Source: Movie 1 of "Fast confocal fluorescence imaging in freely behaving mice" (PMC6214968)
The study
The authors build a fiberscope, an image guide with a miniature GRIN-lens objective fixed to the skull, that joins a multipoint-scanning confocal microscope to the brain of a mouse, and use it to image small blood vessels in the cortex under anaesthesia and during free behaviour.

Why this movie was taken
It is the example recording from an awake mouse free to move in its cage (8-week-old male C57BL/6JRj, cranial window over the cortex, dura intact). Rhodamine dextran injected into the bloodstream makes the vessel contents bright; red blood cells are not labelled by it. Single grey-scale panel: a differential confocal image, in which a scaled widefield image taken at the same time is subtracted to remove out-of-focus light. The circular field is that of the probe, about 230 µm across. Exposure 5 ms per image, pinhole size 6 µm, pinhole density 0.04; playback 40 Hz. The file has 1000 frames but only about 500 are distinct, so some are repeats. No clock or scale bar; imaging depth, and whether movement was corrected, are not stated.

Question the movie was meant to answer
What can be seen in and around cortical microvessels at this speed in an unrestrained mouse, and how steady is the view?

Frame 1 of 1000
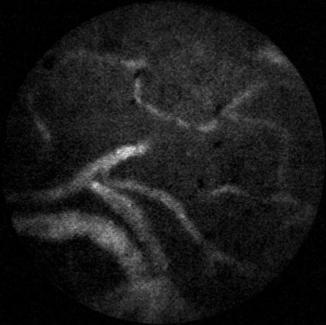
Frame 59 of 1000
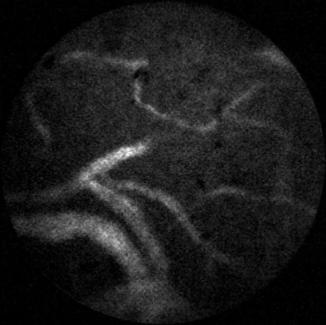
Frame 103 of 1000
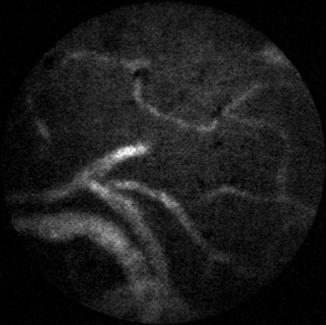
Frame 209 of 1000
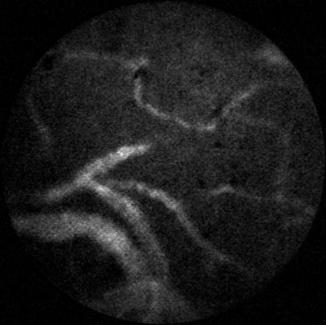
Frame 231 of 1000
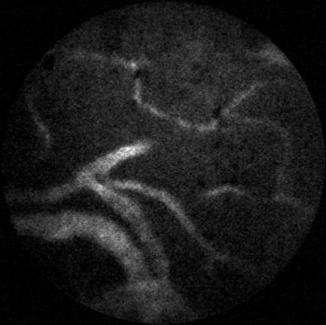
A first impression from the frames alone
A filled capillary without detectable red-cell traffic lies between two fixed dark bodies. Frames: the winding capillary stays filled with dextran, and the notes find no gap travelling through it although the dimmer arc shows gaps clearly. A compact body, darker than the parenchyma, sits at each end of this stretch, at the sharp upper bend and at the far junction, and neither visibly moves. Inference: the segment could be held between two plugs, such as a white cell or a red-cell clump, or two mural-cell constrictions. It could also carry plasma with few cells. A plug need not look darker than parenchyma, so over-subtraction where the vessel dives is a serious alternative. Established: capillary stalls occur in mouse cortex; a segment bounded at both ends would be a more specific arrangement.

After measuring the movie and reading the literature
Two connected capillaries show no passing red cells
In one recording of a freely moving mouse, a small brain capillary and one branch beyond it show no passing red cells for about 2.5 seconds while four vessels nearby carry traffic, so the quiet stretch does not end at the second dark spot as first proposed.

The decisive tests could not be run: no labelled red cells, depth stack, raw confocal and widefield pair, or second movie. This report therefore concerns one junction in one mouse for about 2.5 seconds.

Red cells show as dark gaps in dextran-filled plasma, and moving gaps make a vessel flicker. Four of four small vessels nearby flicker at 2.5 to 3.0 times parenchymal noise, and three of the four also give clear moving streaks. The winding capillary and the upper-right branch beyond the junction both sit at 0.86 times that noise. Simulated cells of ordinary contrast would raise this clearly in both; weak-contrast or very slow cells would be harder to see. The far loop is also quiet, at 0.91 times, but so dim that weak traffic would be missed. So absence of traffic is firm in two of three branches. It is not proof that plasma is still, because pure plasma movement is invisible.

The proposed geometry, a segment held between two plugs, is not supported. Quiet continues past the second dark body, which lies about 5 µm beside the gap in the lumen, and at least four similar bodies lie away from the vessel. The first body fits better: it is on the vessel line, and traffic is present in the top vessel close to it. A plug there alone remains possible. The bodies may equally be unlabelled cells in leaked dextran, a diving lumen with over-subtraction, or fibre defects; the tissue moved too little to tell.

The lumen also contains three standing dips, one of which brightens late by 11%. They could be stationary cells or changes of depth. In one of three branches a dim band seems to move away from the junction at about 11 µm/s. Its drift score beats 150 random segments and 58 vessel windows, but the first half shows nothing and shorter subwindows disagree, with only the last quarter agreeing. It is tentative. The fine slow texture is probably fibre speckle.

The best reading is a stall or near-stall crossing a capillary junction, cause unseen, at about 70%; cell-poor plasma flow is the main rival. Fig 7A shows the vessel, but nothing I read mentions a stall. Brief stalls are well documented in mouse cortex; the nearest paper I opened is PMC10495839. What remains is one high-speed example in an unrestrained mouse, after an acute craniotomy and recent anaesthesia.

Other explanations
1. Held between two plugs at D1 and D2 (first reader): about 7%. Against: the upper-right branch beyond D2 is equally quiet, D2 lies about 5 µm beside the gap, 4 similar bodies lie elsewhere. For: the D1 side does match, since the top vessel carries traffic up to close to D1 (2.5x at its right end) and quiet begins just past it. A plug at D1 alone is therefore open, about 20-25% within the main explanation; it is untested.

2. Cell-free or very cell-poor plasma flow: about 18%. Dextran cannot show pure plasma movement. Against: standing dips, and the tentative creep; neither is decisive.

3. Traffic missed because contrast is too low: about 5% for the winding segment and upper-right branch, higher for the loop. Flow too fast is unlikely: blurred cells of ordinary contrast would still raise flicker.

4. Speckle as the source of slow fine texture: likely for most of it in the winding segment (slow CV 0.040 against 0.038 in a large flowing vein). It does not explain missing traffic.

5. Dark bodies, nature untested: unlabelled cells in shadow against leaked dextran about 45%; lumen diving with over-subtraction about 30%; fibre or dirt defect about 15%; intraluminal plug about 10%. Tissue moved less than 1 px against the field edge, so tissue-fixed and fibre-fixed cannot be separated.

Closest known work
Nearest opened: PMC10495839 (passages), Bessel two-photon stall detection in mouse cortex; incidence 13% in 10 min, point prevalence 0.58%, most under 8 s. Same: stalls recognised in dye-filled capillaries. Differs: 0.57 Hz, hundreds of capillaries. Left as new: one example at about 200 Hz in an unrestrained mouse, with quiet in at least two connected-looking branches.

PMC12340613 (opened, passages): stalls in awake head-fixed mice with oxygen; some nearby capillaries change flux. Differs: point measurements.

PMC9547063 (opened, passages): stalls defined by absent moving cell shadows, often one branch point from a pericyte-ablated segment. Differs: induced.

PMC8421069 (opened, passages): simulated occlusion; flow falls in neighbouring branches, full cessation rare.

PMC8754422 (opened, passages): review of stall causes.

PMC10570379 (abstract only): shadow imaging of unlabelled cells. PMC6508667 could not be opened. One search on freely moving mice returned no report of a stall.

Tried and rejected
- Blinking gaps in the opening frames as traffic: they stand at fixed positions.
- Slow fine texture as immobile cells: no stronger than in a large flowing vein.
- First shear test for creep: missing values or noise-driven, discarded.
- Creep in winding segment or loop: not beyond the null (0 of 2).
- Creep as steady motion through the second half: subwindows disagree.
- Loop as firmly stalled: power too low for weak-contrast cells.
- Whole-field motion: vessel shift sd 0.15-0.21 px, edge sd 0.11-0.17 px.
- Matching dark bodies to fibre defects in Fig 5: resolution too low.

